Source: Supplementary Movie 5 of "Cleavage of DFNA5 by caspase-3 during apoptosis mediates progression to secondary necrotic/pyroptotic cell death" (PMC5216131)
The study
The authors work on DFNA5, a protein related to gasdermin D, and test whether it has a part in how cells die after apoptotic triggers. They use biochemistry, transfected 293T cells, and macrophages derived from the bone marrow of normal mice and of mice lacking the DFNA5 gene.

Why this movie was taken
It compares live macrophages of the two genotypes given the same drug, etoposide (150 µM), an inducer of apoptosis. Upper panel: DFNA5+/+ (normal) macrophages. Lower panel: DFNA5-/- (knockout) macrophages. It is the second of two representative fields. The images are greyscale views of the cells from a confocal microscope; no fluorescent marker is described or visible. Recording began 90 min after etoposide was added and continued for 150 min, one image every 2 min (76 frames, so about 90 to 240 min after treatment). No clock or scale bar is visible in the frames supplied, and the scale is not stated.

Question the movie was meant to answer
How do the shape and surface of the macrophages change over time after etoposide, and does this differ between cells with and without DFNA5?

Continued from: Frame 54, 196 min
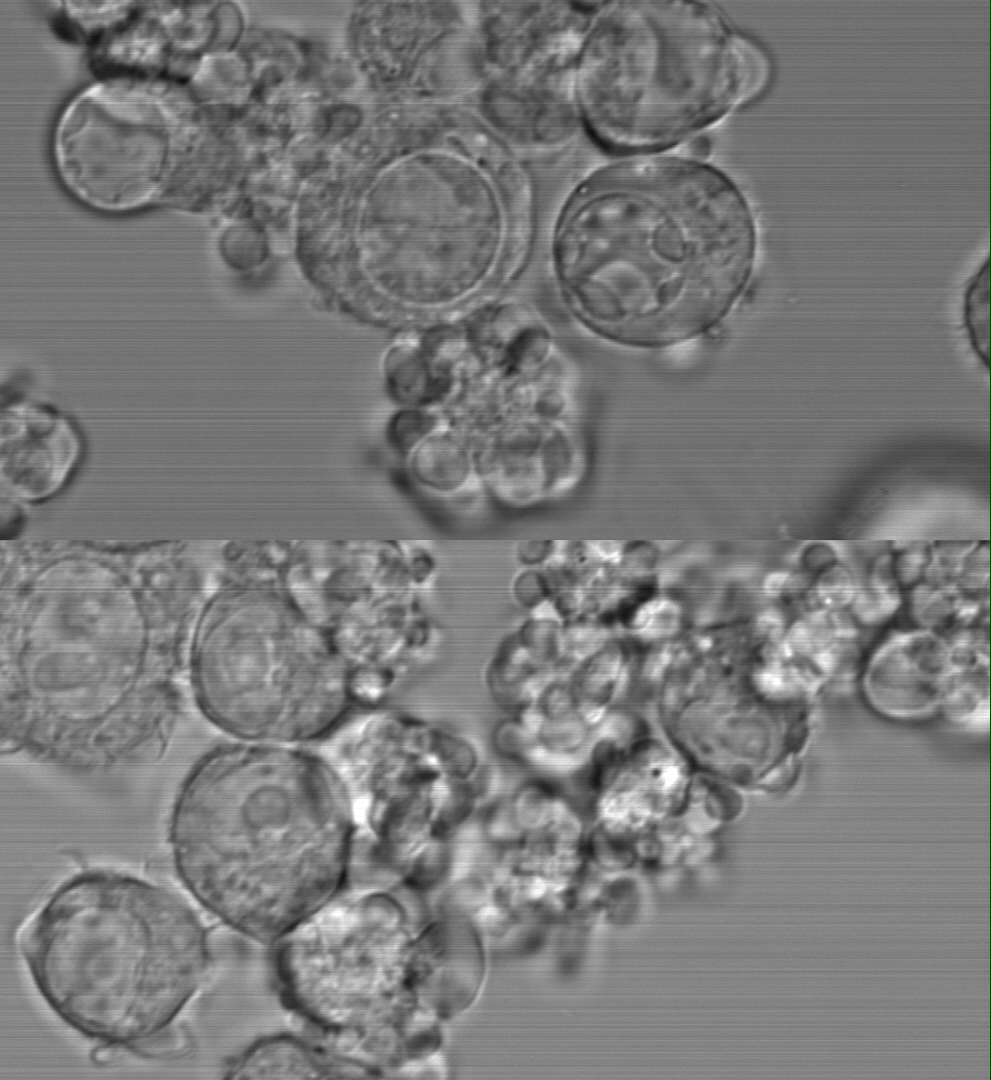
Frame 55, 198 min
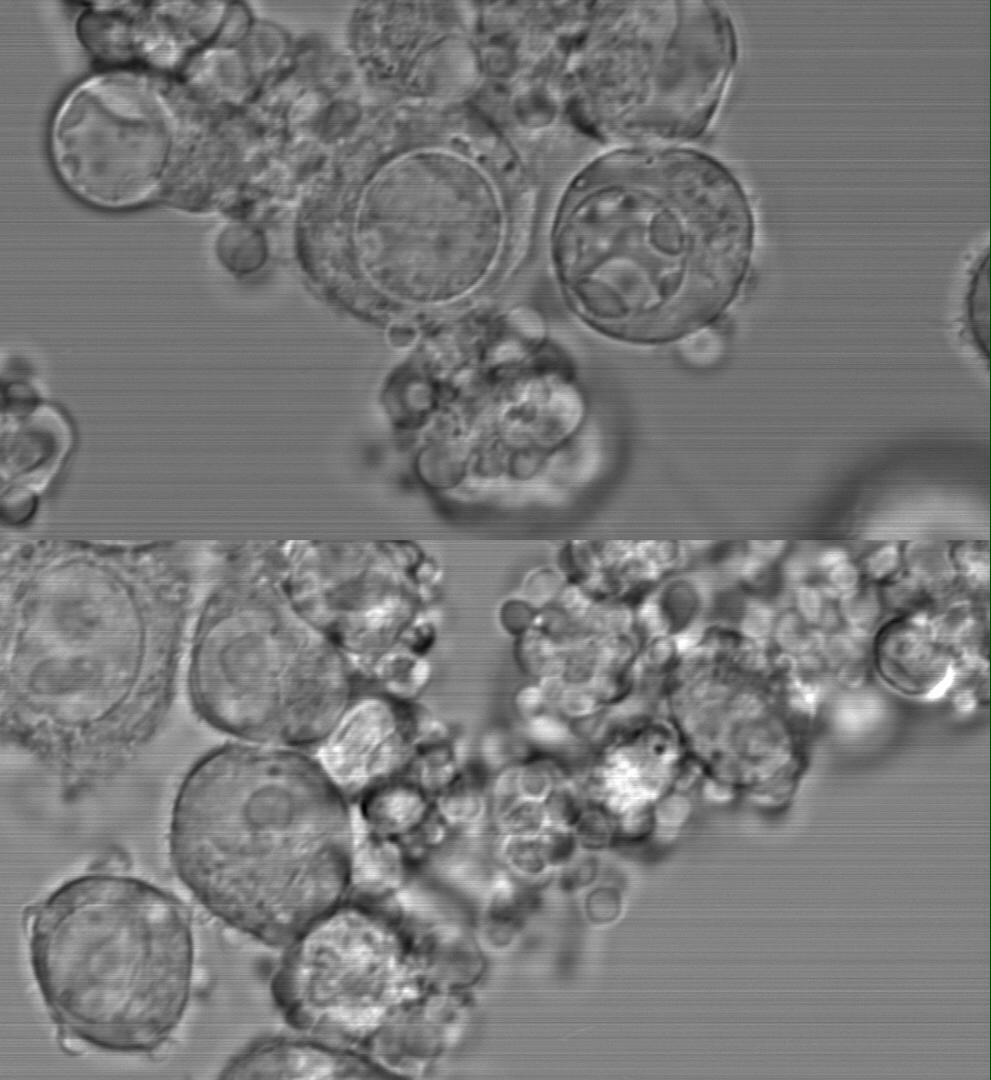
Contraction is still reshaping dying macrophages of both genotypes, and another knockout crosses into execution. At 196 minutes this cell, beside the fragment clusters, still had a traceable nuclear outline; by 198 it is coarsely mottled with a scalloped, budding edge, consistent with caspases attacking lamina and cortex almost together. Its neighbours separate further into discrete rounded bodies, while the recently collapsed knockout loses its broad clear bleb and carries smaller lobes instead. Such quick replacement suggests that actomyosin can still redistribute pressure. The knockout with thin folds has largely withdrawn them, leaving small knobs at its edge but a visible nucleus, so early blebbing is possible but unproven.

Among normal cells, the rosette's vesicles regroup into a lopsided cluster. Another withdraws its clear lobe.

The central normal cell keeps its broadened, faint border and clear rim, and its round nucleus is evenly textured but no larger than at 188 minutes. The extra width is therefore in the cytoplasm and its covering membrane, as early fluid entry would give; some flattening remains possible. It has not yet ballooned far, and the first normal cell keeps a sharp border.

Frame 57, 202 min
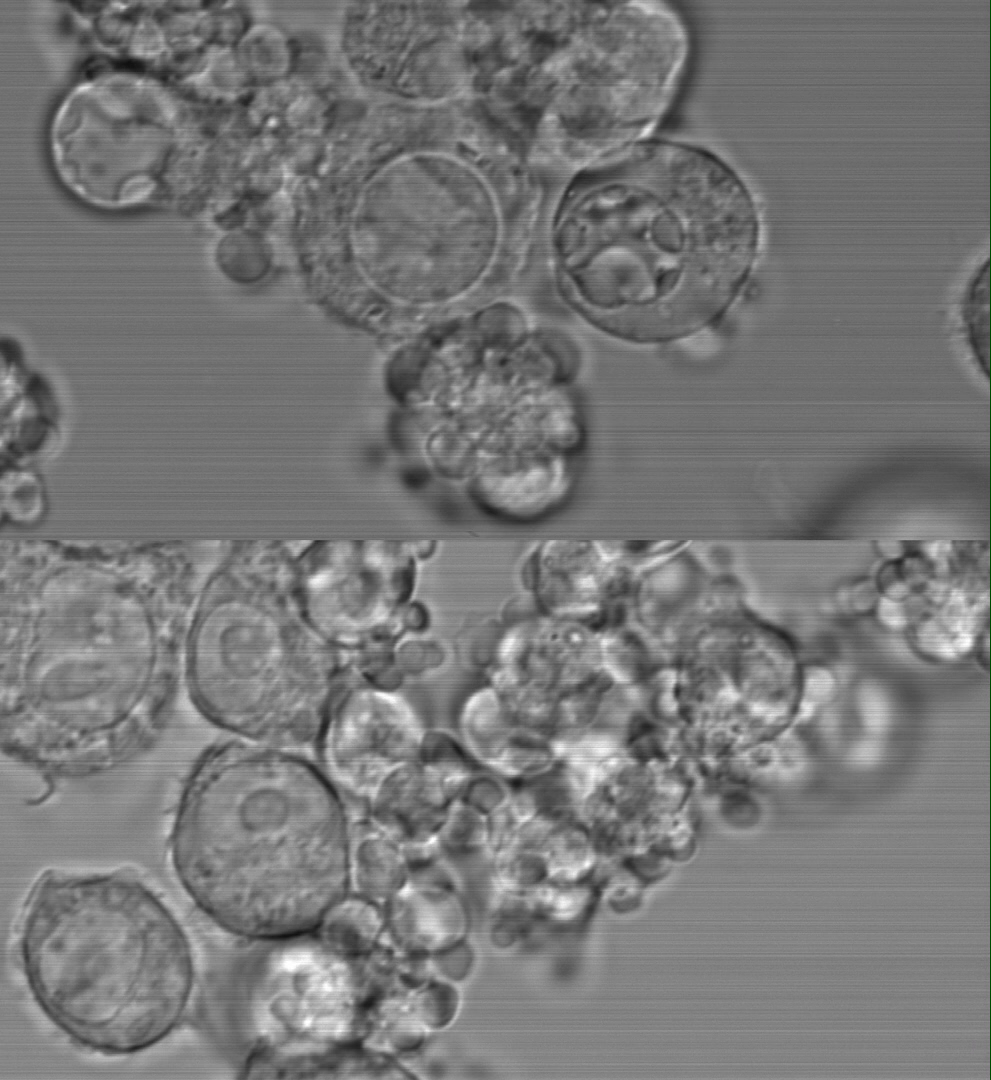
Actomyosin contraction is still redistributing the contents of dying macrophages, with or without DFNA5. The normal lobed cluster pushes out one broad clear lobe at 200 minutes, then draws it in and becomes a compact ring of blebs by 202; a lobed normal neighbour likewise changes shape between images. Such reversals need pressure behind a membrane that is probably not yet freely leaking.

The knockout that entered execution at 198 replaces its scalloped edge with a smoother bulge, while nearby fragments regroup into larger rounded bodies with distinct borders. Three knockouts away from this debris keep visible nuclei and put out fine folds. The one that showed edge knobs at 198 regains a mostly smooth edge, which favours ordinary ruffling.

The first normal cell behaves differently: it becomes slightly broader, with a smoother, nearly circular outline, while the round body holding its compartments draws inward. Slight water entry is possible as cortical tension falls. The central normal cell goes on widening slowly around a nucleus of unchanged size, with a faint border, which points to fluid entering its cytoplasm rather than to contraction.

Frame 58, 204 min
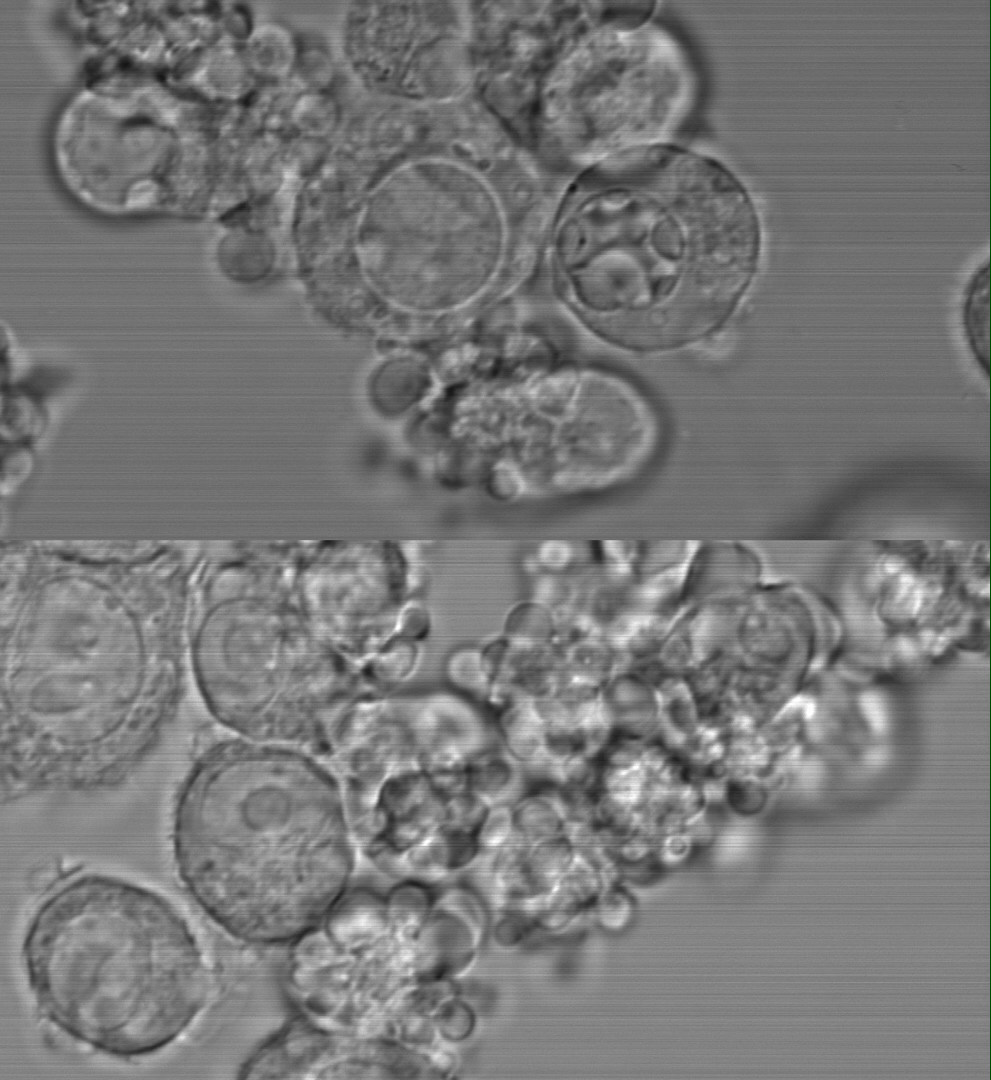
Cortical contraction is still strong enough to drive the contents of dying cells from place to place, in both genotypes. The normal lobed cluster gives up its compact ring and pushes most of its body into one broad, smooth-edged lobe, its granular core streaming in behind while small vesicles are left beside the central cell. A local break in the cortex, with myosin squeezing elsewhere, would probably produce this within two minutes; it is directional extrusion rather than swelling of the whole cell. A normal neighbour also draws into a rounder body.

Dying knockouts do much the same: separate-looking bodies regroup into a broad lobed mass, and another forms a rosette of clear blebs around a granular core. Some apparently detached bodies were therefore probably still connected lobes. Nearby knockouts keep visible nuclei and smooth borders.

The first normal cell is now a smooth sphere whose round, compartmented body, probably the condensing nucleus, is smaller than at 180 minutes inside wider, even cytoplasm. The central normal cell is about a fifth wider than at 180, with a faint membrane standing clear of its granules. That is the start of ballooning; focus alone would not broaden one cell while adjacent borders stay crisp.

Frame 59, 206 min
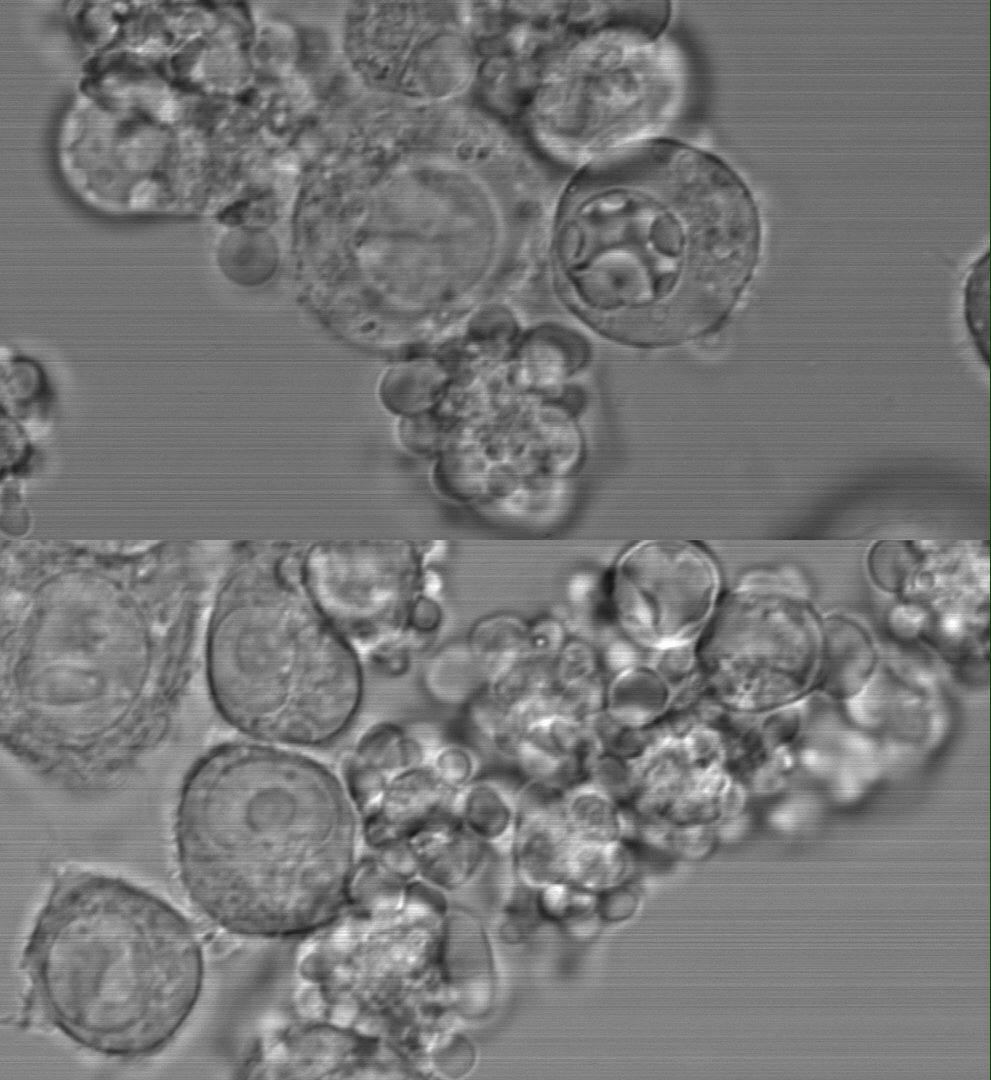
Both genotypes are still contracting, and the normal lobed cluster reverses its last extrusion: the broad lobe is gone, and its granular core is now compact and ringed by several clear blebs. Pressure is probably finding new weak points as cortex reassembles under the old lobe, implying remaining ATP and a membrane still able to hold pressure.

Dying knockouts rearrange just as fast. One beside the fragments draws into a sharply bordered, granular round body next to a large, clear vesicle, while the rosette swaps many of its clear blebs for a coarser mass with one long side lobe. Some sharper borders could reflect a focal shift. Farther away, a nucleated knockout becomes angular with fine projections, probably ruffles or retraction fibres, and another smooths its edge, so both may still be pre-execution.

The central normal cell stays about a fifth wider than at 180 minutes while its nuclear outline grows fainter. Granules lie mostly to one side, and on the other a clear zone separates the nucleus from a thin, smooth membrane. Water entry beneath a membrane freed from its cortex would explain this, although focus may add to the fading. The first normal cell is essentially unchanged and still sharp-edged.

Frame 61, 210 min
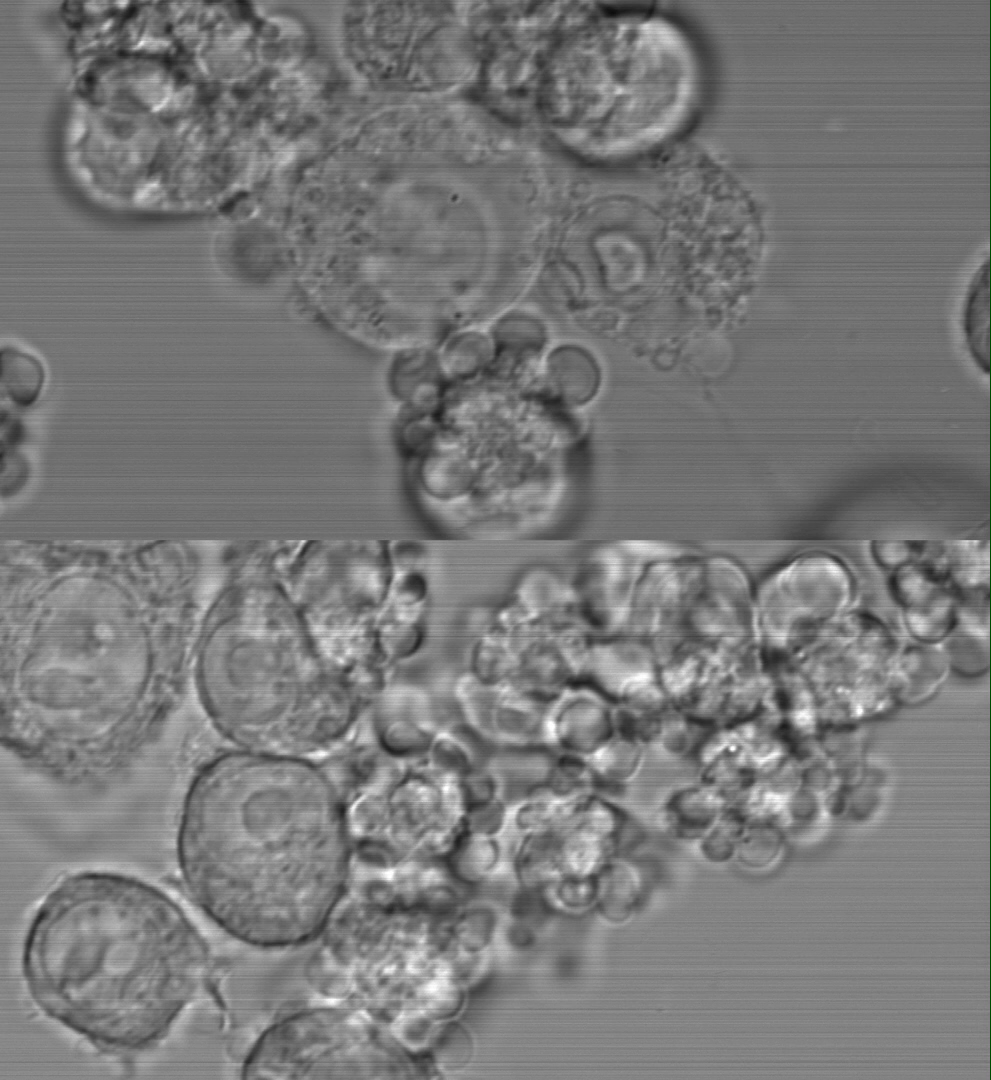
The first normal macrophage to bleb, the one with clear compartments, has probably lysed, the first abrupt membrane failure in this movie. At 208 minutes it still has a sharp border and intact compartments; by 210 its outline has broken up, its contrast has collapsed, and granules are exposed around a faint round body holding a single crescent. Escape of cytosolic protein would remove the refractive difference from the medium, while organelles and nuclear remnants stay behind. Focus alone is unlikely, because adjacent cells remain crisp.

Before the break it had re-expanded by about a quarter from its smallest size at 150 minutes, but only to its width before blebbing. The central normal cell takes another route: without fragmenting it has ballooned to about a quarter wider than at 180 minutes, paling gradually as a thin, smooth membrane bulges away from its granules. Both endings fit pores opened by caspase-3-cleaved DFNA5, though neither cleavage nor pores are measured.

The normal lobed cluster still extrudes a broad body, so lysis is not simultaneous. Dying knockouts keep exchanging lobes yet retain strong contrast and distinct borders, and several undying neighbours keep their nuclei. No knockout balloons or makes this abrupt transition.

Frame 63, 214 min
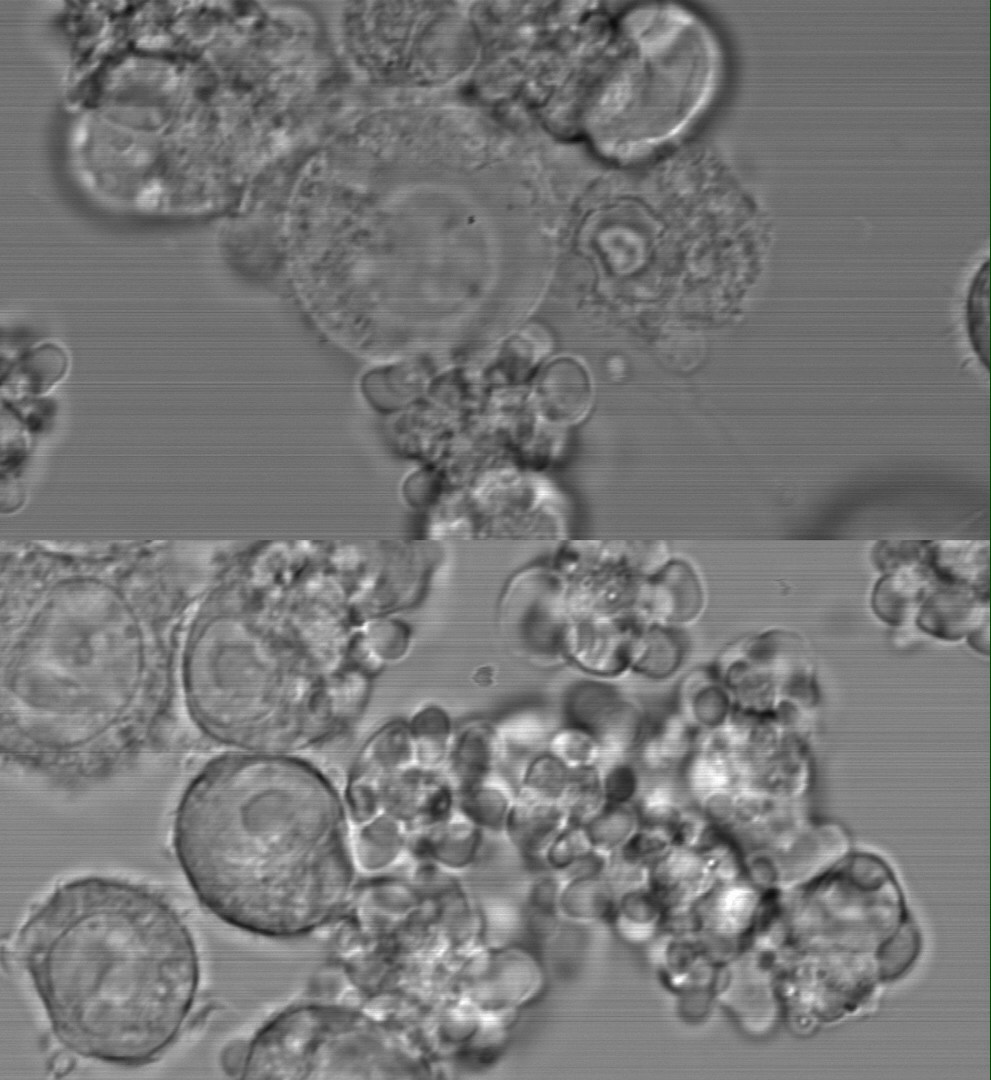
The ruptured normal macrophage does not recover, as expected if its membrane stays open. It remains pale and granular at 212 and 214 minutes, while the round outline enclosing its crescent crumples and tightens around a ring-like remnant. Collapse of an emptied nucleus could explain this. The central normal cell goes on ballooning, now about 30% wider than at 180 minutes, with a thin circular membrane well clear of a round nuclear outline and its internal contrast down to about half of that at 192. A knockout with a visible nucleus is also low in contrast, but it has looked that way since the first image, so it is the fall in contrast together with swelling that points to leakage in the normal cell.

Other normal cells still hold pressure: the lobed cluster shifts its mass while keeping crisp blebs, and a neighbour's clear lobe bulges outward, about a quarter broader than at 210.

Dying knockouts rearrange within two minutes, with one cluster separating from the rest and others forming rosettes. Their bodies keep strong contrast and sharp borders, consistent with sealed membranes and continuing contraction. A nearby knockout withdraws its trailing projections and rounds up without blebbing, its nucleus intact. None ruptures abruptly.

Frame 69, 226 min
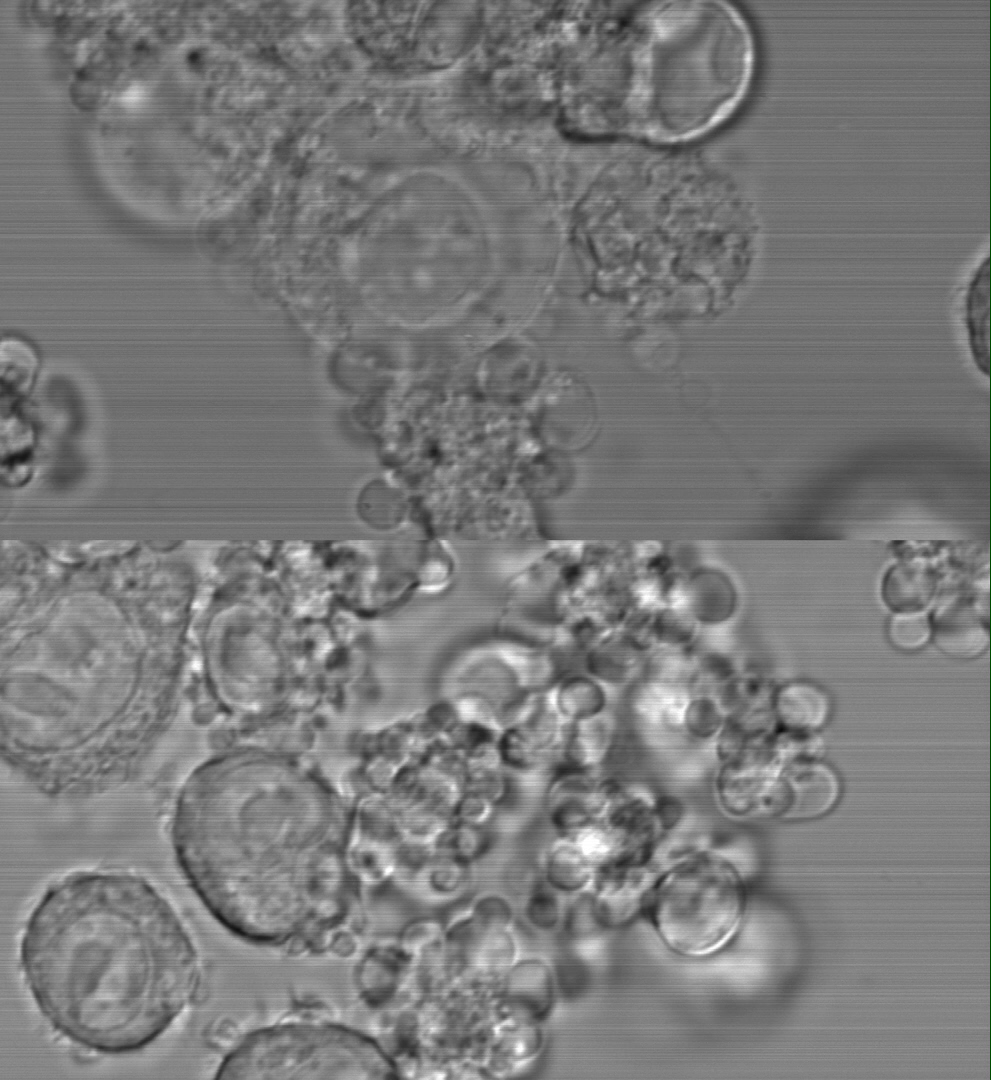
Another normal macrophage, the lobed cluster, has probably lysed. It keeps crisp, dark-edged blebs and shifts its mass through 224 minutes, then by 226 it is paler and granular, with several lobes left as faint, thin-walled rounds. Because body and lobes fade together, they probably shared one cytoplasm that leaked out. Neighbouring normal cells stay sharp, which argues against focus alone. An actively contracting cell therefore lost its seal within about two minutes, as expected if DFNA5 pores open after apoptotic blebbing.

At the upper left, the second normal cell to bleb swells into a smooth dome, its curved edge about 40% wider at 220 than at 210, and pales from about 222; its widening favours fluid entry, though focus may add blur. Fragments of the edge cell above it also lose about half their contrast between 218 and 226. The cell that ruptured first loses its ring-like remnant by 220.

Knockout bodies keep exchanging lobes and retain contrast. From 216 to 224 some round up with clear pockets against the wall, much as the first normal cell did, but they neither enlarge clearly nor fade. A nucleated knockout turns ragged and shrinks between 224 and 226, entering execution without lysing.

